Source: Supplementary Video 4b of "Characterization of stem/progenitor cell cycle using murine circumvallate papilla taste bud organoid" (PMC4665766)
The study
The authors grow three-dimensional organoids in Matrigel from mouse circumvallate papilla, the taste tissue of the tongue, and use fluorescent reporter mice to follow proliferation and cell cycle timing in living organoids.

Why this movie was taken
It follows the late stage of culture (days 9-12) of an organoid from a FUCCI2 transgenic mouse, in growth medium with Wnt, R-spondin, EGF and Noggin; no other treatment is stated. Red nuclei carry mCherry-hCdt1 (G1/G0 phase); green marks mVenus-hGem (S/G2/M phase); both signals are absent briefly around cell division. The grey image is transmitted light. Single panel: a 2D view from confocal z-stacks (20x objective), one time point every 40 min. The printed clock runs from 0.00 to 62.67 h of imaging. Scale bar 50 µm. The paper calls the rounded outer protrusions budding regions and the central part the sphere body.

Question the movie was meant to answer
How do the organoid's shape and the number and position of cells in each cell cycle phase behave over time at this stage of culture?

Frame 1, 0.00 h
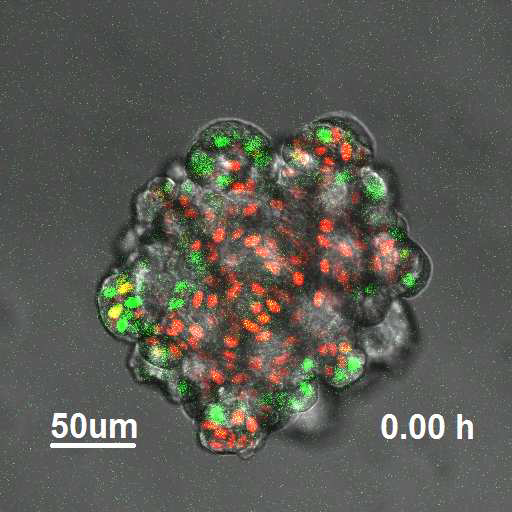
This organoid grew from mouse circumvallate papilla cells, and Matrigel stands in for the basement matrix while Wnt, R-spondin, EGF and Noggin supply niche signals known to sustain epithelial stem and progenitor cells. In the tongue, such progenitors divide to replace short-lived taste cells and the surrounding epithelium. FUCCI2 reads their cycle through protein destruction: the hCdt1 reporter builds up in G1/G0 and is degraded as S phase begins, while the hGem reporter persists through S/G2/M until APC/C destroys it at the end of mitosis. The movie will test whether cycling continues at days 9-12, where, and whether it reshapes the organoid.

At the start the organoid is already a mature, lobed structure about 200 µm wide, and its cells are sorted by cycle phase. hCdt1 nuclei fill the sphere body, so most cells there are in G1 or have left the cycle; hCdt1 alone cannot separate the two. hGem nuclei cluster at the rim, especially in the budding regions, suggesting that local proliferation drives budding. The buds differ, though: the lowest one holds mainly hCdt1 cells. A few nuclei in one lateral bud carry both reporters, probably crossing from G1 into S, although overlapping nuclei in the z-stack could look the same.

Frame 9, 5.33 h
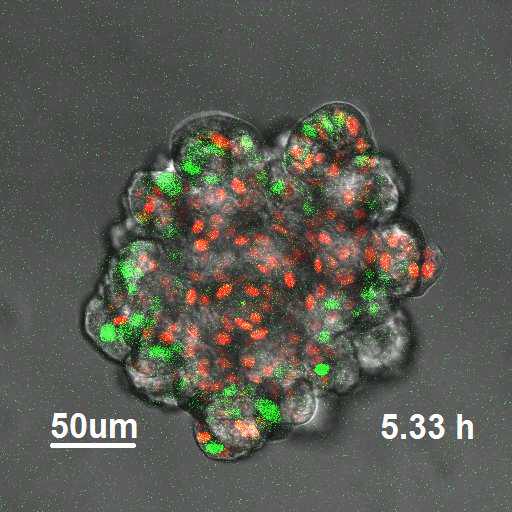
Bud cells are moving through the cycle within hours, while the sphere body stays largely parked in G1/G0. In the left lateral bud, the nuclei carrying both reporters lost hCdt1 and kept hGem within about two hours. This supports the earlier G1/S reading over simple overlap, because hCdt1 is destroyed as S phase starts. The lowest bud, mainly hCdt1 before, gained mixed signals by 2 h and bright hGem by 3.33 h. A broad hGem patch there at 4.00 h was gone by 4.67 h, probably a mitosis, and hCdt1 nuclei still sit beside newer hGem cells.

The opposite change appears in two buds. The large upper left bud, packed with hGem nuclei until about 4 h, gains a crescent of hCdt1 nuclei by 5.33 h, and near the tip of the right lateral bud hGem nuclei gave way to hCdt1. Mitotic exit into G1 would explain both, though no division can be followed and cells may have shifted out of the imaged plane.

The organoid widened by roughly 5-10%, with several buds pushing outward. Rim proliferation probably contributes, but bulging or swelling could also expand the buds.

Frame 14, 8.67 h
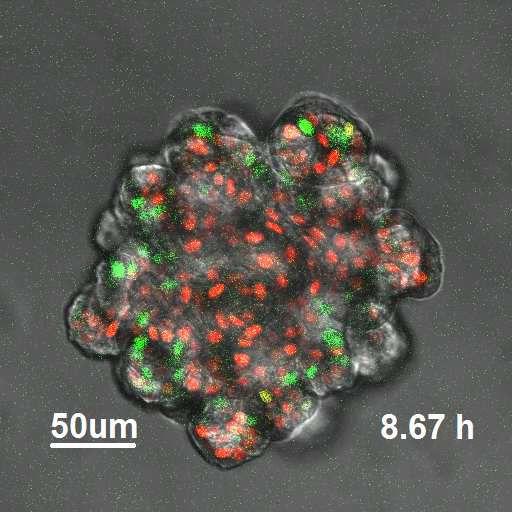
Cells in the buds are now finishing their cycles faster than others start, so hGem begins to thin out. In the 3D reconstruction of this organoid, hGem falls from about 44% of the labelled nuclear area at 4 h to about 26% at 8 h. In a small bud on the lower right flank, one compact hGem nucleus persists for about two hours, spreads into a broader patch, then vanishes within a single 40-min step. This fits hGem spilling from the nucleus as its envelope breaks down at mitosis, then being destroyed by APC/C. Bright hGem cells in two left-side buds vanish just as abruptly. In the lower of these, weak hCdt1 nuclei appear roughly two hours later, as expected for daughters entering G1, though no daughter pair can be traced.

Meanwhile, a nucleus at the base of the lowest bud gains both reporters, probably entering S phase. That bud is again mainly hCdt1, too soon for its cells to have gone right round, so some have probably entered the imaged plane.

The sphere body stays hCdt1-rich, while the lower-left bud protrudes about 10 µm further.

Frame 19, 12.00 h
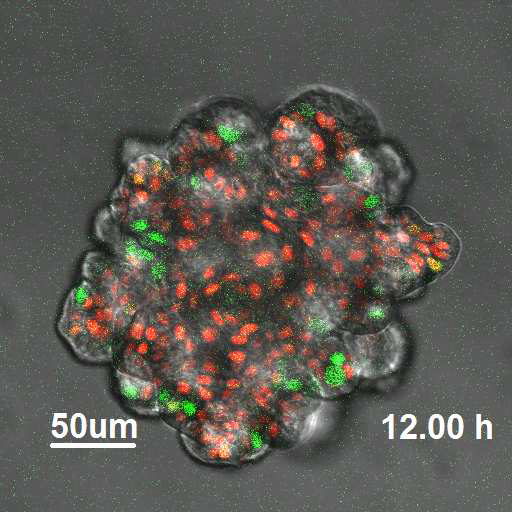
Shape change and cycling are partly uncoupled here: the right lateral bud elongates by roughly 10 µm and narrows while nearly all its visible nuclei carry hCdt1. Divisions during this interval therefore seem unlikely to drive its extension. Earlier divisions may have supplied the cells, with rearrangement, cell shape change or luminal pressure now pushing them outward. Some tip nuclei gain both reporters at the end, so S-phase entry appears to follow the extension.

Across the whole organoid, hGem keeps falling, to about 15% of labelled nuclear area in 3D by 12 h, so more cells are leaving S/G2/M than entering it. The buds stay out of step. In the upper right bud, a compact hGem nucleus spreads and vanishes within about 80 min, again suggesting mitosis, and hCdt1 nuclei come to dominate. At the right edge of the lowest bud, a nucleus passes from both reporters to hGem alone, as expected at S-phase entry. Along the left flank, hGem brightens in a cluster of cells, probably as the reporter accumulates through S/G2.

Many sphere-body nuclei keep their positions and hCdt1 throughout, consistent with long G1 or cell-cycle exit.

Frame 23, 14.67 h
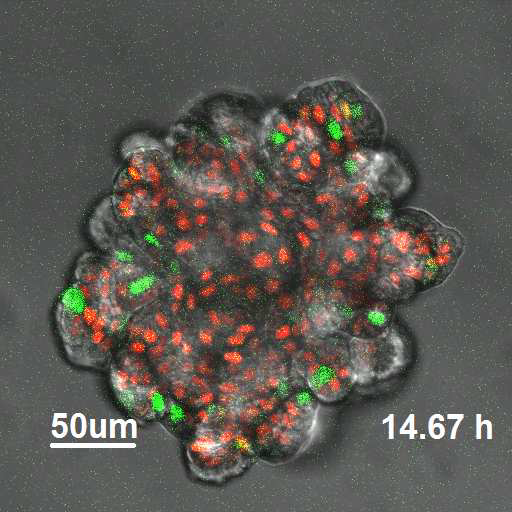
Several bud cells are approaching or completing mitosis while another bud restarts its cycle. At the tip of the lower of the two left-side buds, a compact hGem nucleus brightens steadily, then swells by 14.67 h into a patch roughly 13 µm across, probably a rounded cell whose nuclear envelope has just broken down. In the small bud below it, an hGem nucleus spreads and fades over about 80 min, which also fits mitosis. Bright hGem in the large upper left bud is lost within one step. Here movement out of plane is a strong alternative, because in 3D the cells of this bud have begun to circle together at very roughly 15-20° per hour.

The upper right bud, hCdt1-dominated at 12 h, now gains two bright hGem nuclei and one carrying both reporters, so some of its cells have probably entered S phase. Its G1 state was therefore not a general withdrawal from the cycle.

The lowest bud pushes about 10 µm outward with mostly hCdt1 nuclei, again suggesting that extension need not coincide with division. The sphere body remains largely hCdt1-positive and in place.

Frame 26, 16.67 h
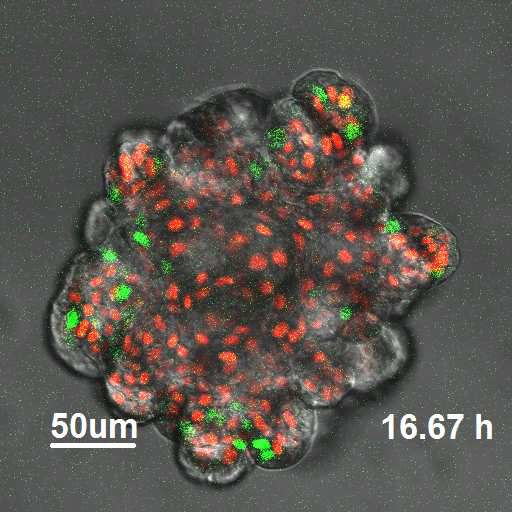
Cells in several buds are passing through mitosis while cells in neighbouring buds enter S phase, so cycling remains asynchronous. The swollen hGem patch at the left bud tip is gone by the next 40-min time point, supporting the earlier mitosis reading; the smaller hGem nucleus now there may be a neighbour. A broad hGem patch in a small lower-right bud disappears equally fast. In the small lower-left bud, the last bright hGem nucleus persists through 16.00 h, then leaves only a faint spread signal, again as expected at division. No daughter pairs are resolved.

Where the lowest bud meets its right neighbour, a nucleus carrying both reporters becomes hGem-dominated within about 80 min, consistent with S-phase entry. Other bright hGem nuclei appear beside it so suddenly that some probably moved into plane.

The left lobes bulge about 5 µm outward and their outline smooths, whereas the right lateral bud's pointed tip rounds up with hCdt1 cells crowded inside, so its elongation has paused. The sphere body stays mostly in G1/G0.

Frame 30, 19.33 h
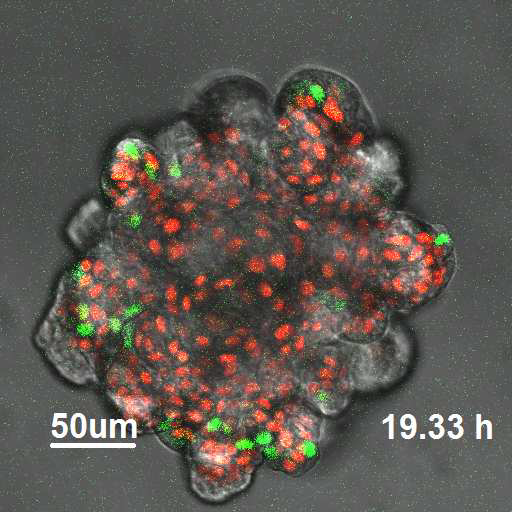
Bud cells are entering S phase at several separate sites, and one transition can be followed in a single cell. In the upper right bud, a nucleus carrying both reporters at 16.67 h gradually loses hCdt1 and is bright with hGem alone by 19.33 h. Two cells in the large left bud go from both reporters toward hGem within about 80 min, and a nucleus at the tip of the upper-left flank lobe does the same.

The large left bud also loses two older bright hGem nuclei between 17.33 and 18.67 h, so new S-phase entries follow probable mitoses. At the lowest bud's junction with its neighbour, hGem cells persist throughout, fitting the longer S/G2 stretch.

The lowest bud and the left lobe extend roughly 6-10 µm, yet their outermost parts show almost no reporter nuclei in this plane. In the 3D view, hCdt1 nuclei fill the advancing tip of the lowest bud, so there the empty look comes from labelled cells lying outside the plane, and mainly G1/G0 cells are being carried outward. Sphere-body nuclei remain mostly hCdt1-positive and in place.

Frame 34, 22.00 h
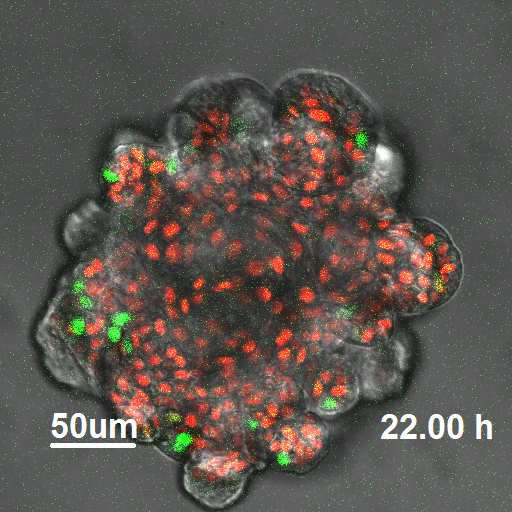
Bud cells complete one round of S/G2 while neighbours begin the next. In the small lower-left bud, mixed signals at 19.33 h give way to an intensely hGem-positive nucleus by 21.33 h. This looks like S-phase entry, but in 3D a cell at that site is already bright with hGem at 20.00 h, so it is probably an older S/G2 cell that moved into the plane. The large left bud keeps a growing group of bright hGem nuclei, supporting the S-phase entries noted there.

At the lowest bud's junction with its right neighbour, the long-lived hGem cells disappear by 20.67 h, and hCdt1 nuclei dominate. Mitotic exit is plausible, but the bud also shifts, so displacement could contribute.

The upper right bud's newly hGem-only nucleus fades by 21.33 h without swelling; it may have left the plane.

The right lateral bud swells into a smooth dome while remaining mainly hCdt1-positive, again suggesting growth without local division. The previously dark upper left bud shows several hCdt1 nuclei. Its cells are circling together at about 20° per hour in the 3D view, which carries new nuclei through the plane. Persistent rotation is also known in mammary organoid alveoli (PMC10903482). Sphere-body nuclei remain in place.

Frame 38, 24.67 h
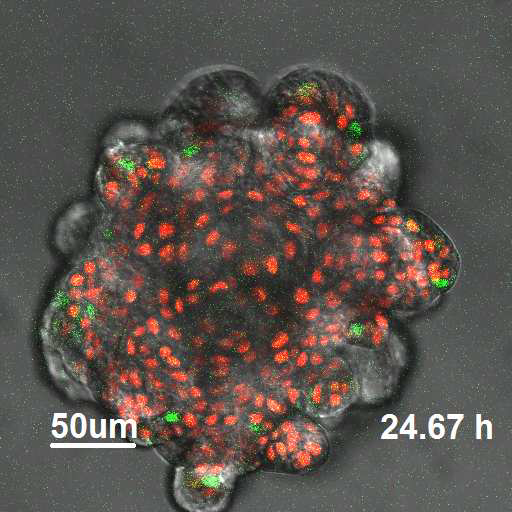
Cells in the budding regions finish division in quick succession, while neighbours begin S phase. In the large left bud, two adjacent bright hGem nuclei vanish one after the other by 24.00 h; a third swells into a broad patch at 24.00 h and is gone by 24.67 h. The swell-then-loss sequence recurs in the small lower-left bud (22.67-23.33 h) and the small lower-right bud (24.00-24.67 h), as expected for nuclear envelope breakdown followed by APC/C activity. No daughter pairs are resolved.

S-phase entry is clearest beside the dividing lower-left cell, where a nucleus carrying both reporters becomes hGem-only by 22.67 h and stays so. A right-bud tip nucleus makes the same switch, so this mainly hCdt1 bud retains cycling cells.

These exits outpace new entries: only about a dozen hGem nuclei remain in the plane, against roughly 30-40 in the first hours. Overall shape changes little, and the sphere body remains hCdt1-rich.

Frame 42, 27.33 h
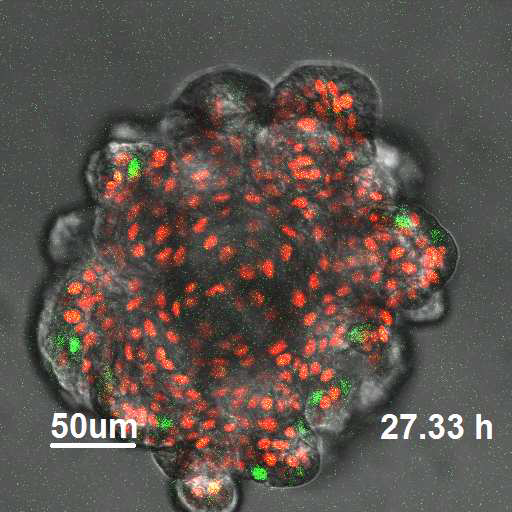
Three bud cells enter S phase at separate sites, and their reporter switches are the clearest so far. On the upper flank of the right lateral bud, a mainly hCdt1 nucleus gains hGem by 26.00 h and is almost hGem-only by 27.33 h. A cell in the small lower-right bud makes the same switch between 25.33 and 26.67 h, and one in the upper-left flank lobe follows. hCdt1 destruction overlapping hGem accumulation for one to two hours explains all three.

In the lowest bud, bright hGem fades at 26.00 h and hCdt1 then predominates, probably reflecting mitotic exit, though no daughters can be traced. The upper right bud's hGem nucleus also dims and disappears.

The right-bud tip nucleus that had entered S phase is lost from this plane by 25.33 h, but in the 3D view it is still bright with hGem at 26.00 h, so it moved rather than divided at that moment.

The lower-right neighbour of the lowest bud extends about 8 µm, while the sphere body stays hCdt1-rich.

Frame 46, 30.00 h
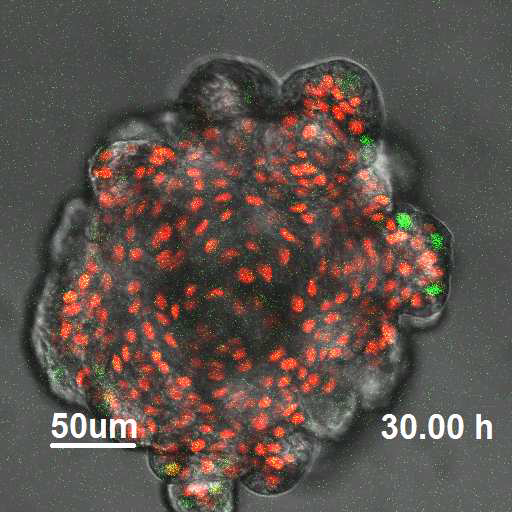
Cells in the right lateral bud are advancing through S/G2 while most other buds lose their hGem cells. The cell on its upper flank that I read as entering S phase keeps hGem and brightens by 30.00 h, supporting that reading. A tip nucleus also brightens, and a third hGem nucleus strengthens from 28.67 h, fitting reporter accumulation, although the third may partly have come into plane.

Elsewhere, bright hGem cells vanish within one step in the large left bud (by 28.00 h) and beside the lowest bud (by 28.67 h), consistent with mitotic exit. In the upper-left flank lobe, the cell that lost hCdt1 at about 26.67 h keeps its place, spreads at 29.33 h and is gone by 30.00 h. If it is one cell, it spent only about 3 h visibly hGem-only before probable mitosis; S phase begins earlier, while hCdt1 is still fading. The small lower-right bud loses hCdt1 nuclei as well as hGem. In 3D an hGem cell persists there, so this bud has slipped out of the plane.

Near the lowest stalked bud, cells carry both reporters, probably at G1/S. The sphere body remains hCdt1-rich.

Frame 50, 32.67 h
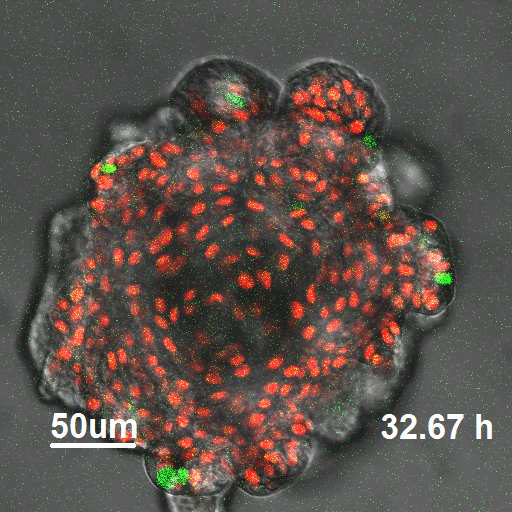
Cells at the rim begin S phase while the body's nuclei become arranged in rings around a darker core. From this interval, elongated body nuclei mostly lie tangential to the centre, whereas they had little or weak alignment before. PMC4783902 reports concentric lingual organoids with proliferating cells at the periphery and differentiated cells toward the middle; stratification is probably under way here too.

In the upper-left flank lobe, a nucleus gains hGem over its hCdt1 by 31.33 h and is hGem-only by 32.67 h. In the small bud above the stalked one, the nucleus carrying both reporters at 30.00 h becomes hGem-only by 31.33 h and brightens, joined by an adjacent hGem nucleus. These are probably not daughters, since APC/C would have cleared hGem at division. A separate hGem cell appears in the large upper left bud, whose circling dies out by about 32 h in 3D.

In the right lateral bud, two of three hGem nuclei vanish by 30.67 h; division between time points and movement out of plane both fit.

One nucleus inside the sphere-body region gains weak hGem beside hCdt1, hinting at occasional cycling there, although overlap is possible. The stalked bud loses its reporter nuclei here but keeps them in 3D, so it left the plane.

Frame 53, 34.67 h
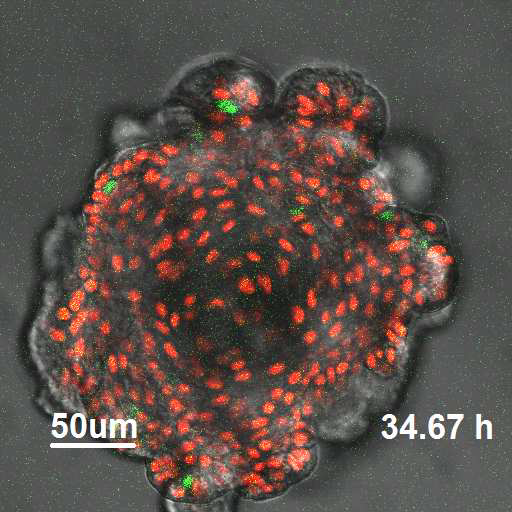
Bud cells are completing mitosis while others progress through S phase. On the outer flank of the upper right bud, a compact hGem nucleus swells at 34.00 h into a patch roughly 11 by 17 µm and is gone by 34.67 h. The right lateral bud's tip cell spreads and dims on the same schedule. Both fit envelope breakdown followed by APC/C destruction of hGem. Above the stalk, the broader of two hGem nuclei disappears by 33.33 h, probably also dividing. No daughter pairs are resolved.

At the upper base of the right lateral bud, a nucleus carrying both reporters becomes hGem-only by 33.33 h and stays so, as expected at S-phase entry. The recent entrant in the upper-left flank lobe keeps hGem without hCdt1, supporting that reading, while the separate hGem cell in the large upper left bud brightens as it accumulates the reporter.

In the sphere-body region, the mixed signal I noted now looks like an hGem nucleus partly overlapping an hCdt1 neighbour. Its persistence still suggests rare cycling there, among nuclei that mostly remain in G1/G0.

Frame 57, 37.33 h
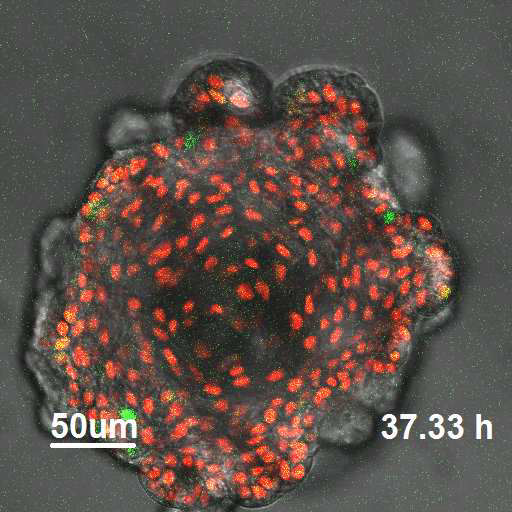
Bud cells complete S/G2 at different times while new groups begin S phase. In the large upper left bud, the hGem cell present since about 31 h stays compact until 36.00 h, swells at 36.67 h into a patch roughly 20 µm across, then is gone by 37.33 h, as expected for envelope breakdown followed by APC/C destruction. In the neighbouring upper-left flank lobe, the cell that became hGem-only at 32.67 h nearly doubles its hGem area at 37.33 h while its total signal holds, so it is probably starting mitosis too. The two give a visible hGem-only phase of roughly 5-6 h before probable mitosis, if each is one cell throughout.

Nuclei carrying both reporters appear in the left lobe and at the right bud tip, with weaker mixed signals in the upper right bud, probably marking G1/S. A faint lower-left hGem nucleus brightens steadily, fitting accumulation through S/G2.

The lone sphere-body hGem signal disappears by 35.33 h without swelling, weakening the case for cycling there. Its neighbours remain hCdt1-positive and in place, and overall shape changes little.

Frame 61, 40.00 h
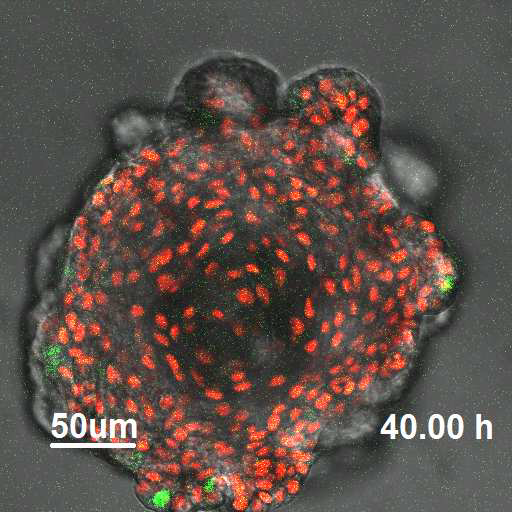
Cells in most buds enter S phase within the same few hours, and several switches can be followed step by step. In the left lobe, neighbouring nuclei carrying both reporters lose hCdt1 and are hGem-only by 39.33 h, confirming my G1/S reading. The right bud tip switches by 38.67 h, the upper buds follow more weakly, and a lowest-bud nucleus becomes hGem-only by 40.00 h. Its much brighter neighbour appears so quickly that movement into plane probably contributes. In 3D, hGem cells also rise slightly, to about 35, some on the near face of the body as well as in the two upper buds, so this plane undercounts them.

Other cells probably divide. At the upper base of the right bud, a compact hGem nucleus swells at 38.00 h and is gone by 38.67 h; the upper-left flank's spread signal also vanishes. No daughters are resolved. That right-bud cell became hGem-only about 5 h earlier, much like the flank-lobe cell, so a short visible S/G2 phase appears common here. Sphere-body nuclei in the plane stay hCdt1-positive and in place.

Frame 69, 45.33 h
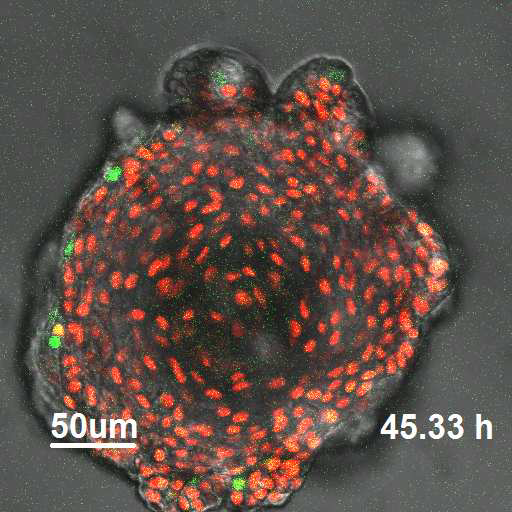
Bud and rim cells keep entering S phase asynchronously, and two can be followed closely. On the upper-left flank, a nucleus carrying both reporters at 40.67 h is hGem-dominated by 42.00 h and then brightens through 45.33 h, as expected when hCdt1 is destroyed and hGem accumulates. In the lowest bud, another gains hGem from about 42.00 h but still carries hCdt1 at 44.67 h and is hGem-dominated only at 45.33 h, so the overlap around S-phase entry varies from cell to cell. The left lobe gains a nucleus carrying both reporters, beside a bright hGem cell.

Other cells probably finish S/G2. The lowest bud's brightest hGem nucleus weakens and spreads by 42.00 h, then is gone by 42.67 h, fitting mitosis. Its older neighbour is lost by 44.00 h without visible swelling. The right bud tip drifts gradually from hGem to hCdt1, so cell displacement may contribute there.

Both upper buds extend about 5 µm, with mainly hCdt1 nuclei inside and weak hGem near the right one's tip, so rearrangement or luminal pressure probably contributes. The organoid's outline is now close to its widest. The sphere body remains hCdt1-rich.

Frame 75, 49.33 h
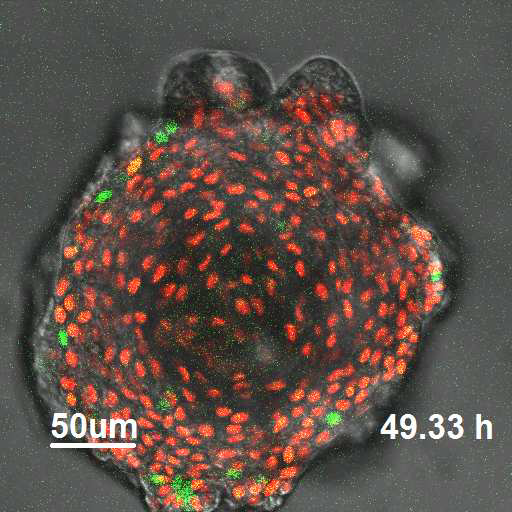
Neighbouring rim cells are out of phase even when they touch. In the left lobe, the nucleus carrying both reporters at 45.33 h becomes hGem-only by 47.33 h, as expected at S-phase entry, while the older hGem cell beside it broadens at 48.00 h and is gone by 48.67 h, fitting mitosis. No daughters are resolved.

S-phase entry recurs on the lower-right rim, where hCdt1 gives way to bright hGem between 46.00 and 48.00 h, and on the upper-left flank by 48.67 h. That flank's earlier hGem cell disappeared by 46.00 h without swelling, so division or displacement is possible. In the lowest bud, an hGem signal spreads at 49.33 h to about 13 by 18 µm, perhaps envelope breakdown.

The upper right bud's hCdt1 nuclei shift basally while its outline persists, leaving the tip unlabelled; rearrangement or luminal filling could explain this. Faint hGem persists at two sphere-body sites, hinting at rare cycling or out-of-plane cells, among nuclei still mostly hCdt1-positive.

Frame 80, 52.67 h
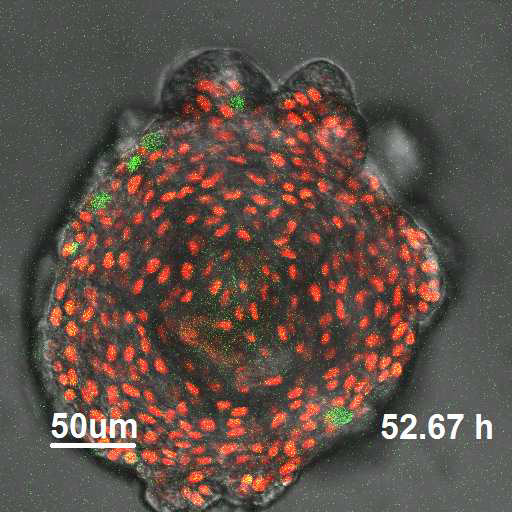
A burst of probable divisions occurs at scattered rim sites, close enough in time that hGem cells thin out in the lower buds. On the upper-left flank, one of two adjacent hGem nuclei spreads at 50.67 h and is gone by 51.33 h; its partner spreads only at 52.67 h, so touching cells divide about 2 h apart. Cells farther down that flank and on the lower-right rim also spread at 52.67 h, while neighbouring nuclei stay sharp, arguing against focus loss. The lowest bud's broad patch vanished by 50.00 h, supporting envelope breakdown.

The left-lobe cell that became hGem-only by 47.33 h spreads at 50.67 h. With the lower-right cell, this suggests a visible hGem-only phase of roughly 3-6 h, if identities hold. Between the dividing left-flank cells, a nucleus carrying both reporters becomes hGem-only by 52.67 h.

Of the two faint sphere-body hGem signals, the deeper one dims without swelling, whereas the other spreads at 50.00 h before fading, so occasional division inside the body stays possible. In the core, a diffuse haze in both reporter channels emerges between the nuclei, while the surrounding body shows none; leaked reporter from dying cells or autofluorescent material could cause it.

